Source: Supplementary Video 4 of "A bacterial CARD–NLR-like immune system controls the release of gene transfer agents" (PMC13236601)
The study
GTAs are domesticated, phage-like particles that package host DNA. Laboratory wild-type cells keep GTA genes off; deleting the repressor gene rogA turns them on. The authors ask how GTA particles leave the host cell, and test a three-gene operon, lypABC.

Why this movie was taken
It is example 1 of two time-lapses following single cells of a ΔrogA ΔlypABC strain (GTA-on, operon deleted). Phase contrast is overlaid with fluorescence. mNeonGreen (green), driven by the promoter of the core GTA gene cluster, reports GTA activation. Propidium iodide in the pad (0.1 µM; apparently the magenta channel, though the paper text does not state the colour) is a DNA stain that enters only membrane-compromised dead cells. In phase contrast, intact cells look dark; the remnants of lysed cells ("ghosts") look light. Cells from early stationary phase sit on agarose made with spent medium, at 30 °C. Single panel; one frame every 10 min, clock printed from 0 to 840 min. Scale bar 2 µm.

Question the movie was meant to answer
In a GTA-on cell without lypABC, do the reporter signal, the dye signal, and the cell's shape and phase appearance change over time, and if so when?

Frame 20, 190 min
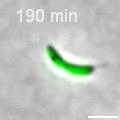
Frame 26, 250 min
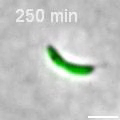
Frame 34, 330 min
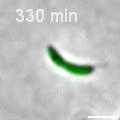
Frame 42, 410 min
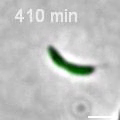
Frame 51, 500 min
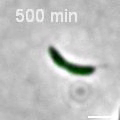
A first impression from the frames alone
A phase-dark, reporter-poor patch appears in the same frame as the contraction and stays fixed for hours. At 120 min a patch with less mNeonGreen is visible in one arm, with brighter reporter on both sides. It stays in place through at least 280 min, then becomes harder to resolve as the signal fades. Soluble protein mixes across a bacterium in seconds, so something must keep excluding it. The patch is dark rather than pale in the overlay, which argues against a watery plasmolysis bay and for dense material: packed capsids, compacted DNA, an aggregate or a storage granule (inference). Its appearance with the contraction suggests that water or energy loss made crowded cytoplasm condense, or made an existing body visible by concentrating it.

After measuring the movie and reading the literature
A reporter-poor hole sharpens when dying bacteria shrink
In three of three filmed Caulobacter cells that switched on gene transfer agents but could not burst, a fixed spot poor in the green reporter deepened as the cell abruptly shrank, but only one of the three shows it clearly arising at that moment, and what fills the spot is unknown.

What cannot be tested comes first: there is no GTA-off or capsid-mutant movie, no granule stain and no membrane marker, so neither the content of the hole nor its dependence on GTA can be settled.

The hole itself is real. In the main cell the reporter is smooth while the cell swells. Between frames 12 and 13 the cell shortens from 61 to 55 pixels and loses 14% of its area, with almost no loss of summed signal. In that frame a reporter-poor spot appears a fifth of the way along, on the arm away from the stalk. Its depth in the green channel goes from under 7% to 18%, then about 25%, later about 35%, and it stays at 0.20-0.23 of the length. Frames of equal brightness before and after give 4.5% and 27.6%. The paper's own mNG panels show it absent at 90 min and present at 140 min.

One measurement is weaker. After phase subtraction, limited by coarse colour coding, the main-cell dip is only 6-10% after contraction and up to 7.6%, elsewhere in the arm, before it. The full-resolution channel and the published panels therefore carry the claim.

In Video 5 both cells contract and their gaps deepen, so deepening with contraction is 3 of 3. But both already had a shallower gap after phase subtraction, and one lies at a constriction. A clear new onset is 1 of 3. In Video 1, with lypABC intact, a dark spot is present from the start, so some such spots precede death. The ΔrogA cells lyse and cannot test persistence.

'Phase-dark' is not supported: the interior is clipped to black. The spot is only not visibly pale, so a watery bay is disfavoured rather than excluded.

When the DNA dye enters, no bright spot marks the hole in 3 of 3 cells, which argues against accessible condensed DNA. A dye-poor zone lies nearby but not exactly there. Capsids are dispersed in the tomograms shown, which disfavours a capsid cluster.

A storage granule fits best: tomograms of this strain show a phosphate granule free of ribosomes and capsids, and Caulobacter normally carries one or two. Yet that granule is about 100 nm wide, while a 30% dip needs about 250-300 nm (inference), and shrinkage alone would not raise contrast so much. Growth, clustering, movement or a membrane infold is needed as well.

The authors describe the contraction and display the hole; I found no comment on it. Left as new is the measured coincidence in three cells. A polyphosphate stain or ppk1 mutant, with a membrane marker, would decide.

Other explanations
1. Inner-membrane infolding or local plasmolysis bay at contraction, about 25%. For: deepening with shrinkage in 3 of 3 cells, reporter retained. Against: no pale area, though clipping weakens this; ΔlypABC tomograms show intact inner membranes, from batch culture at unknown stage.
2. Protein or ribonucleoprotein condensate formed at energy or water loss, about 12%. For: timing, immobility. Against: no marker.
3. Shape: thin waist or bend, about 12% overall. Likely contributes in Video 5 upper, where the gap (0.51-0.58) lies at or beside a constriction at about 0.5 and is present before contraction. Against in the main cell: waist at 0.42-0.45, hole at 0.20.
4. Packed GTA capsids, about 5%. For: GTA-on strain. Against: capsids dispersed in the tomograms shown.
5. Compacted host DNA, about 3%. Against: no dye-bright spot in 3 of 3, unless compaction blocks dye.
6. Compression, saturation or focus, about 3%: matched-brightness frames and the separate mNG panels argue against; the edge-gradient step at frame 13 and the small phase-subtracted dip are the points in favour.

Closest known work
Nearest: PMC13236601 (source, opened): same cells; contraction described, hole visible in Extended Data Fig. 1b and granule labelled in Fig. 3c, but no link made. Left as new: the measured coincidence of hole deepening and contraction in 3 of 3 cells and its fixed position for hours.
PMC13250506 (opened, passages): Caulobacter polyphosphate granules, one to two per cell in M2G by DAPI, and dense puncta thought to be PHB; no GTA, no contraction, no reporter exclusion in the passages read.
PMC11352279 (opened, passages): Rhodobacter sphaeroides polyphosphate granules 106 to 202 nm and PHB 179 to 383 nm on growth arrest; large enough, but another species and no shrinkage.
PMC9632790 (opened, keyword search, no match): Caulobacter GTA background.
Abstract only: PMC8858994 (E. coli stationary-phase polar phase-bright foci), PMC12510024 (solid-like Caulobacter BR-bodies under copper), PMC10865782 (lambda polar lysis).

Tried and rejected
My first draft claimed that the dye is poor at the same spot in all three cells. That used the red channel without subtracting phase. After subtraction dye dips remain (main 10-25% at 0.22-0.28; Video 5 upper 36-40% at 0.53-0.54; lower 21-26% at 0.32-0.33), but they are offset, or at a constriction, and overlap pre-contraction features, so I narrowed the claim to 'no dye-bright spot'.
Also narrowed: 'each Video 5 cell gains a gap' became 'the gap deepens'.
Saturation and compression: largely rejected. Focus drift: background flat, edge gradient not. Red-channel dip as evidence of phase darkness: rejected, clipped and contaminated by coded colour. Dim early-frame dips and the failed axis in Video 1 frame 8 (32 px) were discarded.

